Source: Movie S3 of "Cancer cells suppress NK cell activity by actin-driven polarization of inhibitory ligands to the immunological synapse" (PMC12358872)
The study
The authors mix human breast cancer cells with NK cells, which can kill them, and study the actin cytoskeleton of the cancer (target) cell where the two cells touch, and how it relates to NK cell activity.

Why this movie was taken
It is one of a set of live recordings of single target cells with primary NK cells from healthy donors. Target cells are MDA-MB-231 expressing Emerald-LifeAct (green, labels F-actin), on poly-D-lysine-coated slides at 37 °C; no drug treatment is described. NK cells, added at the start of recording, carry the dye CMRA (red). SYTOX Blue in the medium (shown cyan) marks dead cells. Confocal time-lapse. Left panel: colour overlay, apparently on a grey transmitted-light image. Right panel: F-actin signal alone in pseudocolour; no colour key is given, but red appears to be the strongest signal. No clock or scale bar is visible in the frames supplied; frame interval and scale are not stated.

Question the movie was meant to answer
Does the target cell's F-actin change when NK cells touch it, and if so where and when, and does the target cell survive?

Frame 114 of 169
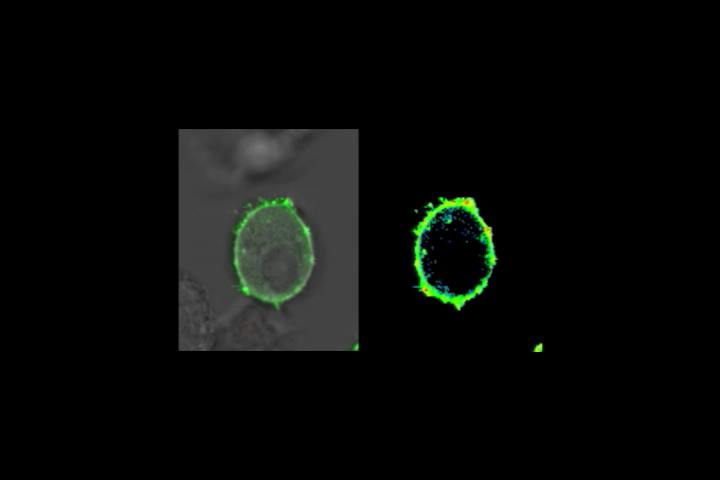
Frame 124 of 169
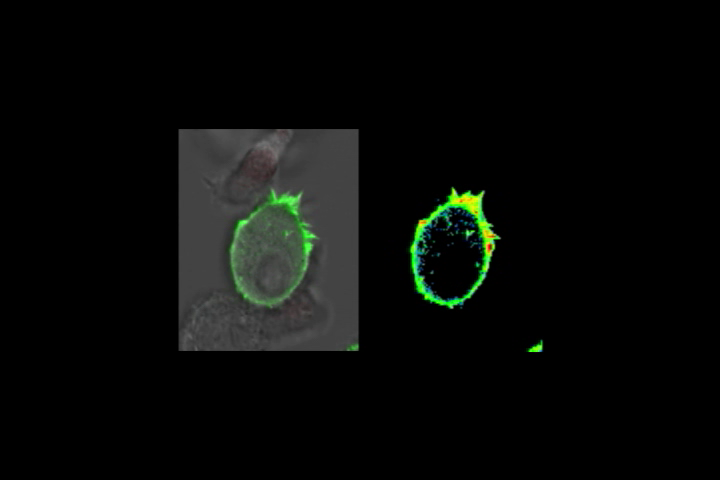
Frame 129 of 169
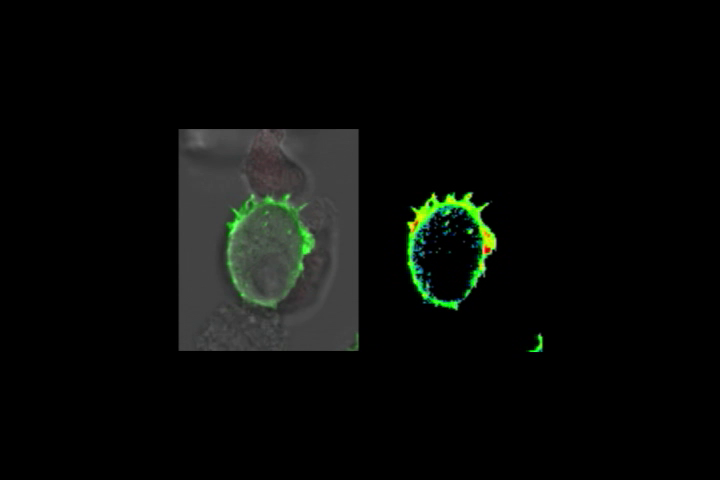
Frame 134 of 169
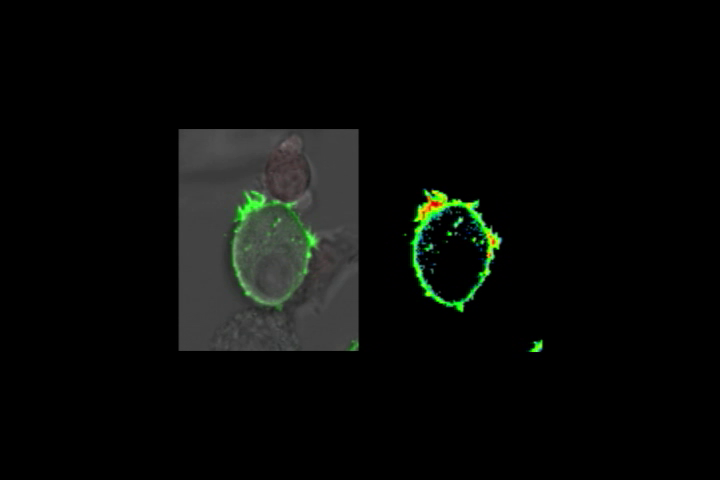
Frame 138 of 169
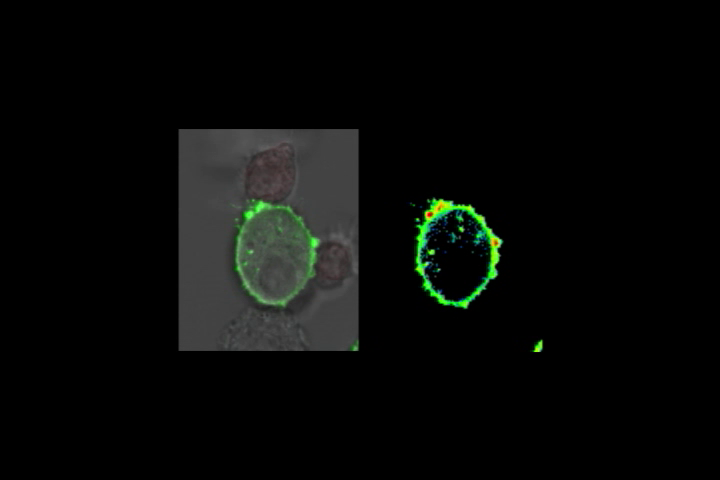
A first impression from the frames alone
Target F-actin-rich sites often precede the NK cell, which then moves onto them. Seen: the polar tuft and a flank spike stood before the NK edges reached them (frames 114-124). The shoulder patch was enriched by frames 124-134, before the upper NK cell shifted toward it (138). The lower corner mass was dense at 148, before the lower NK blunt end settled there (157-158). The simple order of contact then accumulation is therefore often reversed. Inference: actin-rich protrusions may capture or steer NK cells by presenting adhesion ligands, and the target then reinforces the site. Unseen contacts above or below the plane, or thin unlabelled NK veils, could also explain the order.

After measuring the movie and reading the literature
Cancer-cell spikes before NK contact: mixed evidence
At two of four sites on one cancer cell, actin rose about one image (roughly a minute) before an NK cell visibly touched there, but at a third site the NK cell was there about six minutes before the actin, so the idea that actin patches capture NK cells is untested.

What is missing comes first: the claim needs 3D imaging with an NK membrane label and ligand maps, and neither exists here. Cause is untested, and everything below concerns one target cell with four sites.

The first reader saw target F-actin patches apparently standing ready before an NK cell moved onto them. The clip has only 36 distinct images, about 67 s apart by the stamps in Fig. S1C.

One of four sites contradicts the claim. At the lower corner a lamella and NK dye were present while local actin was below the cell's median; all three sector bins held cell texture in five successive images, and the actin mass rose only at 143-148. The NK end seen there at 158 was returning.

Two of four agree, narrowly. The right flank was raised at 119 with no texture in the sector, and an NK lamella about 10 pixels away covered it by 124-129. The upper pole was raised at 114, one image before in-plane NK contact, though a blurred NK cell hung just above. The left shoulder rose as an NK lamella approached; it stayed bright for two images without in-plane NK before texture returned, so it is ambiguous.

Does actin-rich, cell-free cortex predict arrival? With a mask that excludes the optical halo and detects 90% of a known contact, hot bins later met a cell in 9 of 13 cases against 70 of 152 others, more than in any of 35 rotations. That goes against a pure staining artefact. Yet later NK dye reached 0 of 13, the mask also counts an unlabelled neighbour cell, and the bins come from few events. Earlier tests disagree with each other: dye alone gave 13 of 22 against 35 of 354, while excluding textured cortex gave 1 of 18 against 11 of 145. In the first encounter, 0 of 29 hot bins were followed by NK dye.

None of five other movies shows the order clearly. S1 has weak enrichment with NK cells crowded on one side. In S4 the NK cell landed on an unenriched pole.

The most likely account is mixed: contact drives slow accumulation, as the paper says, and spikes fluctuate or respond to NK edges close by or out of plane. Capture by pre-formed spikes stays possible at two sites. The nearest work, the source paper and a study of filopodia and actin at NK contacts in the same cell line, does not, in the passages read, test which comes first.

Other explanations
(1) Pre-formed actin protrusions capture or steer NK cells (about 15%). FOR: 2/4 sites lead by one image; 9/13 vs 70/152; dye-only test 13/22 vs 35/354 (1/35); mycalolide B halves conjugation in the paper, which shows a general need for target actin, not site choice. AGAINST: corner reversed; hot sectors at 95-110 not followed by NK dye; 0/29 hot bins in the first encounter; later NK dye 0/13; the S4 landing site was not enriched. No ligand was imaged.
(2) Pure chance overlap of spikes and searching NK cells (about 15%). FOR: actin percentile just before NK-dye arrival 0.47-0.53 in this movie. AGAINST: the rotation ranks above, and 0.67 in S1.
(3) NK contact above or below the plane starts every lead (about 10% as sole cause). FOR: blurred NK cell over the pole. AGAINST: nothing decisive; one optical plane cannot test it.

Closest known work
Nearest: PMC12358872 (source; opened by keyword passages): same cell, contact then accumulation. Same: actin at NK contacts. Left as new: a visible lead of about one image at 2 of 4 sites.
PMC11808954 (opened, keyword passages): MDA-MB-231 LifeAct with NK-92MI, time-lapse of filopodia protrusion and actin accumulation at contacts, CK-666-sensitive; in the passages read, no test of whether protrusions come first.
PMC6497436 (opened): rapid actin response to NK attack, likened to dendritic cells; no pre-contact test.
PMC11458426 (opened, keyword passages): actin response to direct NK contact; asks whether actin or CD63 polarises first, not actin versus contact.
PMC8181408 (opened, keyword passages): contact-induced actin in CLL cells.
PMC10585106 (opened, keyword passages): review; no capture by pre-formed target actin found.
PMC5404712 (opened, keyword passages): dendritic-cell actin and podosomes stabilise T-cell contacts; different cells.
PMC13187322 / PMC12265740 (search abstracts only): protrusions on the T-cell side.

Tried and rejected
Withdrawn from my first draft: that the reversed order is mainly a staining artefact. That fits 1 of 4 sites, and the new mask goes against it for the rest. The first texture mask caught the optical halo and was replaced. Green-based segmentation failed on S1. An apparent lag -2 lead of actin over NK dye (0/35) did not survive the maximum over lags (10/35), using the call-19 mask. S1 lags -6 to +6 are all high and flat (ranks 0-2/35), so no order. The call-38 test without texture gave 1/18 vs 11/145 (18/35), but 1/4 vs 11/159 (6/35) at threshold 0.9. Many thresholds and masks were tried and bins are correlated, so ranks are descriptive.

